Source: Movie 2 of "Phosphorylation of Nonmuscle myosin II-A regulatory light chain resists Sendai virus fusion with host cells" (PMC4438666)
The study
The authors ask whether nonmuscle myosin II, a motor that works on actin filaments, affects steps of infection by Sendai virus, an enveloped virus that enters by membrane fusion. They interfere with the motor using drugs, siRNA and mutant light chains in cultured cells.

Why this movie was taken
It is the vehicle control for a matching movie of cells given (−) blebbistatin, a myosin II inhibitor. Chinese hamster ovary (CHO) cells treated with vehicle were infected with Sendai virus and kept at 37 °C in humid 5% CO2. Single greyscale panel, apparently transmitted light (mode not stated), with no fluorescent marker. Frames are 2 min apart, for about 12 h; the clock is printed in the frames. Scale bar 10 µm.

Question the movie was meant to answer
How do infected cells with vehicle treatment behave over 12 h, and do the membranes of neighbouring cells mix or not?

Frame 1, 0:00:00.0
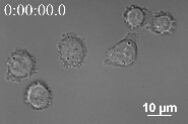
Six CHO cells sit on the dish as separate individuals, each bounded by a plasma membrane over an actin cortex that nonmuscle myosin II tensions. Sendai virus exploits that surface: from other work, its HN protein binds sialic acid and its F protein, once cleaved by a protease, fuses the viral envelope with the plasma membrane at neutral pH. The same proteins can join neighbouring cells, either early through bridging virions or hours later if newly made HN and F reach the surface. With the motor presumably uninhibited here, the movie asks whether touching cells stay separate or merge.

At time zero most cells are rounded and little spread, roughly 10 µm across, and their margins carry short knobs and projections. These could be small blebs, pushed out by cortical contraction, or ruffles and filopodia of cells just attaching; one frame cannot separate them. One cell is further along, drawn into a teardrop with thin protrusions at two corners, so it is probably spreading or polarising. The upper pair is close enough for their fringes to meet, but each body keeps its own outline, as do the two neighbours in the close-up. I see no syncytium, and nothing here shows infection itself, since virions are too small to resolve.

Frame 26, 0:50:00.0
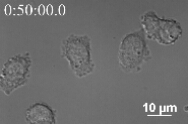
The cells are crawling and spreading, and these movements make and break contacts. Actin probably pushes their edges forward while myosin II pulls the rear in, though nothing here labels either. The teardrop cell draws in its lower-left corner and rounds into a broader oval whose upper end now reaches the upper pair. The central cell stretches into a longer, flatter shape. The two left-hand cells move apart, one extending a lobe away from its neighbour, so being close does not commit cells to joining.

The upper pair's fringes part by 8 minutes, then the bodies meet by about 24 minutes and stay pressed together. At 50 minutes a waist still marks the junction, but the border between them is hard to follow. This looks like adhesion; overlap or early fusion cannot be excluded without a membrane or cytoplasmic label. Fusion this early would more likely involve incoming virions than newly made F.

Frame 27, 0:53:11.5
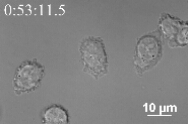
The upper pair is still two cells pressed together, not a merged one: a curved boundary now runs between two rounded bodies, each with its own granular interior. The earlier loss of a clear border was therefore probably overlap or focus, and adhesion becomes the better reading, though a small fusion pore would not be visible without a cytoplasmic label. A thin, pale lobe bulges beside their junction, either a flat protrusion or a bleb.

The neighbouring cell keeps its thin sheet of cytoplasm against the pair, around a thick central body, and extends a short tail at the opposite end. Its side projection is much reduced, so it seems to be remodelling its edge while holding that contact, probably by actin protrusion at some sites and retraction at others.

The whole field jumped together and refocused, so the common displacement is not migration, and the sharper interiors are not evidence of infection. The isolated cells remain separate.

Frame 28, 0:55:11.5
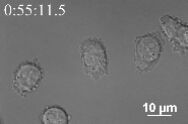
The upper pair is actively reshaping its edge while staying in contact. Within two minutes the smooth, pale lobe beside their junction gives way to a broader, ragged extension with pointed tips. That shape fits an actin-driven protrusion gripping the dish better than a bleb, although a bleb could have retracted and been replaced between frames. The left cell of the pair also looks longer and narrower, as if pulled or spreading along the contact.

The curved boundary between the two bodies is hard to follow again. Since it reappeared after an earlier loss, overlap, flattening or focus probably explains this; fusion remains possible, but the pair is partly out of view.

The neighbouring cell seems to be loosening its contact: its thin sheet now ends in a ruffled margin with a narrow gap before the pair. It also pushes out a small upper-left corner, so that contact has not led to visible merging. The isolated cells make only minor edge changes.

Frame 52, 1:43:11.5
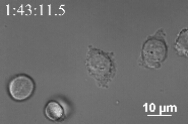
One cell divides in this interval and a second enters mitosis. The lower cell loses its edge knobs and stays smooth and round from about 1:03 to 1:27. At 1:29 a furrow pinches it, leaving a rounded lobe joined by a waist to a second body partly out of view, and by 1:31 a separate sphere, roughly 8 µm across instead of 10, has formed. From 1:33 its partner appears beside it as a blurred body, probably a daughter lifted above the focal plane. Cytokinesis normally depends on myosin II, so this furrow supports a working motor and the vehicle label.

The left cell is still knobby at 1:31, loses its knobs between 1:33 and 1:35, and is a smooth sphere by 1:37. A faint line across it by 1:43 could be a metaphase plate; in other work, mitotic rounding combines rising cortical actomyosin tension with osmotic swelling (PMC7423972), and adhesion loosens.

The cell that touched the upper pair pulls clear, extends tails at opposite ends, then shortens. That contact therefore ended without merging. The pair has largely left view, so its fate is unknown.

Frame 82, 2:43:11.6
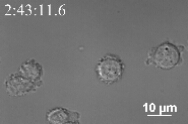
The left cell completes mitosis and divides, confirming the earlier suspicion. At 1:53 it lengthens at right angles to the faint line seen before and a furrow pinches its middle, as expected if that line was the metaphase plate. By 1:57 two smooth, nearly equal spheres touch at a narrow junction. A contractile ring of actin and myosin II normally drives such ingression, so this supports a working motor and the vehicle label, though partial inhibition is not excluded.

The daughters regain knobby surfaces by about 2:11, some 16 to 18 minutes after furrowing; the visible daughter of the lower cell had done the same by 1:49, about 20 minutes after its own furrow. The left daughters then flatten and press together more broadly by 2:43, probably as cortical tension falls and adhesion returns. A boundary still separates them. Their contact comes from division, and a midbody bridge may persist unseen, so it is not evidence of viral fusion.

The central cell keeps a tail until about 2:23, then retracts it and rounds up. It stays knobby, so early mitotic rounding or simple loss of spreading are both possible. No merging is visible.

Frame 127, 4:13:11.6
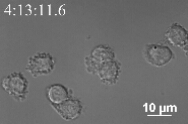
The central cell's rounding was mitotic, and the right-hand cell, the former teardrop, divides soon after it. The central cell is a smooth sphere by 2:57, furrows at 3:11 and is two nearly equal daughters by 3:13. The right-hand cell rounds up smooth with a faint line across it, probably a metaphase plate, furrows at 3:21 at right angles to that line, and is two touching spheres by 3:23. With these, all four of the starting cells that stayed in view have divided. Repeated cytokinesis strengthens the case for working myosin II, and the cells still cycle at this stage, whatever their infection status.

One central daughter lifts out of focus from 3:15 and is back by 3:39, which supports the earlier reading of the blurred body beside the lower cell. Both daughters roughen and press together, with a thin lobe spreading at their side by 4:13, probably as they re-adhere.

The left daughters give the clearest test of merging: their border nearly vanishes at 3:13, yet a gap separates them by about 4:00. A lost border here therefore reflects close contact or overlap. The lower pair, back in view, also keeps two distinct bodies. No syncytium is visible.

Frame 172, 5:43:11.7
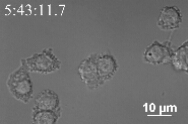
The cells are back in interphase-like behaviour, spreading, crawling and repeatedly remaking contacts without visibly merging. The central daughters give the best test: at 4:29 they look like one flat, borderless sheet, but by 4:43 they are distinct, and by 4:57 each is elongated with little contact left. They then press together again and at 5:43 lie side by side with a clear boundary. Overlap of thin margins probably hid the border. This argues against full fusion, though not against a transient pore.

The left sisters elongate and rejoin through narrow contacts from about 4:43, parting briefly near 5:03, and by 5:43 a thin process links them, probably built by actin protrusion. From about 5:27 the lower of them also touches the lower pair, a contact between cells from different divisions. The smooth sphere in the lower pair turns knobby within minutes of 4:13 without dividing, so smoothness alone does not mark mitosis.

A thin thread links the right-hand cell to its upper neighbour as they separate. These two are the sisters made at 3:21, so a midbody bridge is the better reading, although a retraction fibre remains possible. New F may be made by now, but from other work Sendai virus needs an activating protease to spread (PMC3944018).

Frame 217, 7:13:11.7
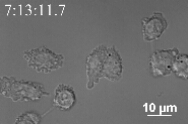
The infected cells stay motile and individual at 7 h. The lower of the left sisters leaves its sibling after a last touch near 6:15, crawls down and elongates, and lies against both cells of the lower pair in turn. At 6:51 these three look like one borderless mass, the most fusion-like scene so far, but by 6:57 the elongated cell only presses its end against the rounded cell, and by 7:13 it has backed off, still pointing a tapered tip at it. This is a useful test, because the elongated cell comes from a different division: membranes met late enough that new HN and F could be at the surface, yet the contact reversed, with no visible fusion.

The lower pair also separates by about 6:27, drawing out a thin thread from about 6:35. Since they are probably daughters of the 1:29 division, a midbody bridge is likely, though a retraction fibre is possible. The thread between the right-hand sisters lasts the whole interval and swings as its cells move, which favours a suspended tether over a trail fixed to the dish; it may be a membrane link, but need not join cytoplasms.

The central sisters nearly part at 6:13, then press together again. Their border is faint at 7:13, but a notch and two interiors remain, so close contact still fits better than fusion.

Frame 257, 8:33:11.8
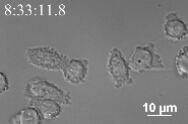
The cells are swapping partners without visibly merging, and the central sisters now settle their own case. They slide apart, are joined only at one end by 7:39, and have separate, intact bodies by 8:03. Their faint border was therefore close contact or overlap, not full fusion.

One central sister stretches to meet the rounded lower cell by about 7:33, so by 7:53 several cells form a chain with blurred margins. It then lets go, moves to the upper-left cell, rounds up and stays attached there. Its former sibling meets the right-hand cell. Such turnover probably reflects protrusion, weak adhesion and contractile retraction.

The lower-left cell slides against, perhaps under, the rounded cell, which is flatter by 8:33. The rounded cell stays tethered to its distant former partner by the thin thread until about 8:13, and by 8:33 that partner has crawled back to touch it, so the two remake contact from opposite ends of the tether. Their outlines remain traceable. The right-hand cell keeps the thread to its sister above and draws out a second strand as its other neighbour separates, probably a retraction fibre. New F, if surface-exposed, may be uncleaved; transient pores remain untested.

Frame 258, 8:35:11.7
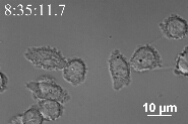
The cells are remodelling their edges within two minutes while their contacts hold. The right-hand cell draws in the broad, flat lobes on its outer side and rounds up, yet it keeps both tethers, so these strands outlast the protrusions around them. The cell above it loses the lobe on its top and shows a small projection on its side instead, and the central sister docked on the upper-left cell pulls in its corner. Rapid withdrawal like this probably combines local actin disassembly with cortical myosin II contraction, though neither is labelled.

In the lower-left group, the elongated cell extends a thin, pointed sheet away from its neighbours and a ruffled margin along its upper side, probably by actin assembly. Its border with the rounded cell is now a clear line with a slight gap at one end, and the third cell's outline stays distinct. A small focus change may sharpen these edges, but three traceable bodies favour adhesion over full fusion.

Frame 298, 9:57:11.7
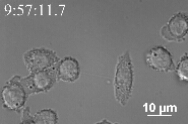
The cells keep trading partners, and the contact most suggestive of merging again comes apart. The rounded and third cells of the lower-left group blur into one broad mass at about 8:49, but the round body's edge stands out again against its flatter neighbour by 8:57. The elongated cell pulls free of both by about 9:09 with its body intact. A cell entering from the left meets its thin sheet between about 9:21 and 9:37, lets go by 9:41, then docks again.

By 9:57 four cells form a chain. The elongated cell's border with the upper-left cell is hard to follow, so overlap and early fusion both fit, although two bodies remain and earlier blurred borders recovered.

The detached central sister stretches into a spindle, probably with actin extending its ends. From about 8:45 a very faint, straight line runs from it to the sibling docked on the upper-left cell and keeps joining them as both move. It behaves like a suspended tether, either a persistent midbody bridge or a retraction fibre, so only the bodies of these sisters are fully separate. The right-hand cell's upper tether is last traceable at about 9:53, while its sister above makes a smooth lobe, either lamella or bleb.

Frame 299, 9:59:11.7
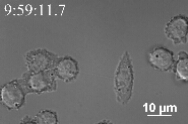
The chain of four cells holds together while its members rework their edges, and the most fusion-like border becomes easier to see. A curved line now separates the elongated cell from the upper-left cell, so overlap of thin margins is the better reading, though a small pore would not show. The elongated cell pushes a flat, angular sheet out beneath the docked sister, probably by actin assembly. The upper-left cell trades its smoother outer margin for short, radial ridges, which could be microspikes or retraction fibres left as the edge pulls in. The cell at the left end withdraws its upper lobe, and the ruffled process between it and the cell below shrinks back, opening a gap.

The smooth lobe on the upper right cell is gone within two minutes, replaced by knobs. That speed suits a bleb drawn in by cortical actomyosin, but a fast lamella collapse is possible. The faint line to the spindle-shaped sister is dimmer but still just traceable along the same path, so slight defocus explains the change better than release.

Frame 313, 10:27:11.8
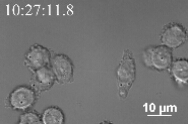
The cells keep exchanging contacts, and the suspect pair in the chain comes apart as two intact cells. The elongated cell withdraws its angular sheet and rounds up by 10:03, then by 10:17 pulls away from the upper-left cell, which trails a broad tail toward it. It presses back by 10:23, and at 10:27 a clear border separates them. Such reversal argues against full fusion, and the few dark granules, probably vesicles or lipid droplets, show no obvious exchange, a weak test of mixing. The left-end cell is meanwhile letting go, with only a thin, ragged process left at the junction.

Two distinct round cells return at the lower edge. If they are the partners that blurred together at 8:49, they did not fully merge either.

The spindle-shaped sister shortens slightly, and its lower end becomes a rounded knob, either a bleb or a retracting tail. The right-hand cell spreads a lobe on its free side and touches its upper neighbour again, perhaps drawn together by contracting protrusions.

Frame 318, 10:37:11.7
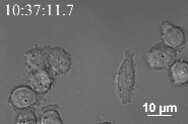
The chain is breaking and re-forming contacts within minutes, again without visible merging. The left-end cell lets go of the elongated cell by 10:31, leaving a pointed, ragged process in the gap. The elongated cell, meanwhile pressed up until its border with the upper-left cell blurs, shows a distinct outline at 10:33, then shifts back and meets the left-end cell by 10:35. Protrusion, weak adhesion and contractile pulling could together drive such reversals.

The docked sister slides upward and presses more broadly against the upper-left cell. Their border is faint by 10:37, but two bodies and a deep notch remain, so overlap fits better than full fusion; a small pore remains possible.

One lower-edge cell pushes out a broad, arched sheet in the last few minutes, probably an actin-driven lamella. The spindle cell's terminal knob is gone by 10:31, replaced by a frayed, broader end. The faint line between this cell and its sister runs through the whole interval, following the cells as they shift, which fits one lasting tether rather than strands made and lost.

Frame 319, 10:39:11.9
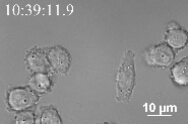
The cells rework their edges within two minutes while most contacts hold, and another blurred border resolves. A clear line now separates the docked sister from the upper-left cell, so overlap, or focus, explains the earlier loss better than full fusion, although a small pore would not show.

The right-hand group rounds up. The uppermost cell's ruffled shoulder gives way to a compact sphere capped by a pale lobe, either a bleb pushed out by cortical contraction or a remnant of the retracting edge. The right-hand cell gathers its body around the same dark granule, leaving a thin fringe on its free side. It keeps touching the upper cell, but its contact with the lower one narrows as a gap opens. Cortical myosin II probably helps this rounding.

The left-end cell bulges toward the elongated cell, while the lower-edge cell largely loses its arched sheet. The faint line between the sisters persists, favouring a real tether over an artefact, but it cannot show whether their cytoplasms connect.

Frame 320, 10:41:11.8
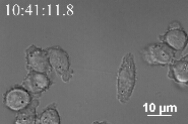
The cells reshape quickly, and again without visible merging. The left-end cell withdraws the bulge it had pushed toward the elongated cell and gathers into a sphere within two minutes, probably through cortical actomyosin contraction. That is too little to call mitosis, since earlier rounding passed without division. The elongated cell spreads a thin, ruffled sheet toward it, and a clear border separates them.

The docked sister changes the other way: its round body with a fringe of short projections stretches downward and ends in a knob, either a protruding tip or a bleb, while a sharp line still divides it from the upper-left cell. That cell trades its knobs for angular corners, as if spreading. A smooth, pale lobe on a lower-edge cell looks more like a bleb.

On the right, the upper cell keeps its cap, which could be a slow or renewed bleb. The right-hand cell loosens its rounded outline, and its lower neighbour extends a flat lobe beside their contact, so that rounding was brief. The faint line between the sisters persists.

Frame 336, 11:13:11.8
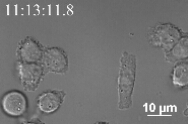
The chain breaks at its left end, again into intact cells. The elongated cell and left-end cell stay pressed together until about 10:57, then part, leaving a clear gap by 11:07. The elongated cell instead holds the upper-left cell across a sharp border, so adhesion persists there without full fusion. The left-end cell and a lower-edge cell, meanwhile, link through a thin process by 11:03 and separate by 11:13.

The left-end cell stays knobby until about 11:03, then becomes a smooth sphere by 11:13. Release from its neighbours and rising cortical tension would suit mitotic entry, but I see no plate or furrow, and an earlier smooth cell did not divide.

The spindle cell broadens both tapered ends into blunt margins, probably by actin-driven spreading; the faint line to its sister still spans the gap of roughly 20 µm and tilts as the sister moves, so the tether has held. The right-hand cell moves upward with a ruffled edge, its neighbours still distinct. The upper cell's cap lasted until at least 10:45, making one brief bleb less likely.

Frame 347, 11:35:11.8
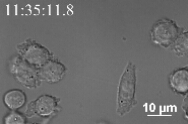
The left-end cell divides, so its smooth rounding was mitotic entry after all. It stays spherical for about 20 minutes, and at 11:25 a clear bright band crosses its middle, as expected of a metaphase plate. The cell lengthens at right angles to that band by 11:31, furrows at 11:33, and by 11:35 is two smaller, nearly equal spheres joined at a narrow neck. A ring of actin and myosin II normally drives such rapid ingression, so the motor probably still works late in infection, as the vehicle label predicts, and this cell can still complete a cycle. The neck comes from division, not viral fusion.

The docked sister, upper-left cell and elongated cell pack into a tighter trio. A thin sheet spreads from their lower side by 11:23, is gone by 11:27, and a similar one comes and goes again, probably through cycles of actin assembly and retraction. Some borders are faint, but three bodies remain, so adhesion or overlap still fits better than full fusion.

On the right, the lowest cell pulls clear intact by 11:21. The spindle cell narrows its upper end to a point, reversing its earlier broadening.

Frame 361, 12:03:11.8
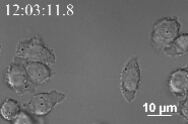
By about 12 h the cells still crawl, divide and trade contacts as individuals, with no syncytium visible. The lower-left cell of the trio gives one last test: it loosens from its right-hand partner by 11:45, sends a thin sheet onto the lower-edge cell by about 11:49, and overlaps it at 11:59. By 12:03 it has withdrawn, leaving a gap, and presses against its former partner across a sharp border. Actin protrusion and contractile retraction probably drive this reversal.

The visible daughter stays smooth until 11:45, then turns knobby, as earlier daughters did on leaving mitosis. The lower-edge cell extends a small lobe into a tapered protrusion, while the spindle cell briefly forks its upper end, then shortens.

The faint line from the trio's right-hand cell, the docked sister, to the spindle cell stays traceable until near the end, though barely in the last frames. These two are the central sisters, so a long-lived midbody-derived tether is plausible; a retraction fibre remains possible.

Full fusion is thus unsupported among visible cells; small pores, and infection itself, remain untested.

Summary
Sendai virus can join neighbouring cells if HN and cleaved F bring their membranes close enough to fuse, either through incoming virions or later from newly made protein. The CHO cells here mostly behaved as motile, dividing individuals. Six rounded, knobby cells at 0:00 crawled and formed brief contacts over the first hour. A wave of mitosis followed, with furrows at 1:29, 1:53, 3:11 and 3:21, so all four starting cells that stayed in view divided. From about 4 h, daughters spread, elongated and exchanged partners, probably by actin protrusion, weak adhesion and contractile retraction. Borders repeatedly blurred and then recovered, as between the central sisters, fully apart in body by 8:03, in the three-cell mass of 6:51, and in the chain that broke at 10:17 and 11:07. Another cell showed a plate at 11:25 and a furrow at 11:33. Repeated cytokinesis suggests that myosin II still worked. In the companion movie, captioned as (−) blebbistatin, a rounded cell shows a plate at 6:35 and re-spreads without dividing, so the contrast fits the vehicle label here. At 12:03 the traceable cells remained distinct.

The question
Partly answered. Under the probable vehicle treatment, cells stayed motile, divided and held reversible contacts, and I saw no full cell-cell fusion over 12 h. The best evidence is separation after close contact: cells from different divisions looked merged at 6:51 and had parted by 7:13, and other blurred contacts came apart by 9:09 and 10:17. At 12:03 the trio keeps its internal borders, although some cells left view. Membrane mixing itself is untested: hemifusion, small pores and virus-cell fusion would be invisible without lipid or content dyes. Infection is not shown, and F may have lacked cleavage. The companion's caption reports membrane mixing within 12 h and binucleate cells; because the inhibitor also blocks cytokinesis there, extra nuclei alone would not show fusion.

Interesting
First, thin tethers join cells born together. One links the right-hand sisters from about 4:00 to 9:53, over 6 h after their 3:21 furrow. A fainter one joins the central sisters from about 8:45 to near the end, almost 9 h after theirs. A third joins the lower pair, probably sisters, from about 6:35 to 8:13. Midbody bridges that were cut late or not at all would explain this; retraction fibres could too, and the right-hand cell also drew a strand from a neighbour of unknown origin. Confidence is high that the tethers are real, moderate for a division origin. Tubulin, midbody and membrane markers would identify them, and photoactivated GFP would test cytoplasmic continuity.

Second, four divisions cluster between 1:29 and 3:21. Recent plating, chance or partial synchrony could explain this; an effect of infection is possible but unsupported. Confidence in the clustering is high for this field, but cells are few. A cell-cycle reporter in infected and mock cultures, over many fields, would test it.

Third, surface knobs disappear at mitosis and return roughly 16 to 25 min after each furrow. They may reflect cortical or membrane-reservoir changes that could affect viral access. Confidence is high for the pattern, low for its meaning, since one cell smoothed without dividing. Actin and membrane imaging with labelled virions would test it.

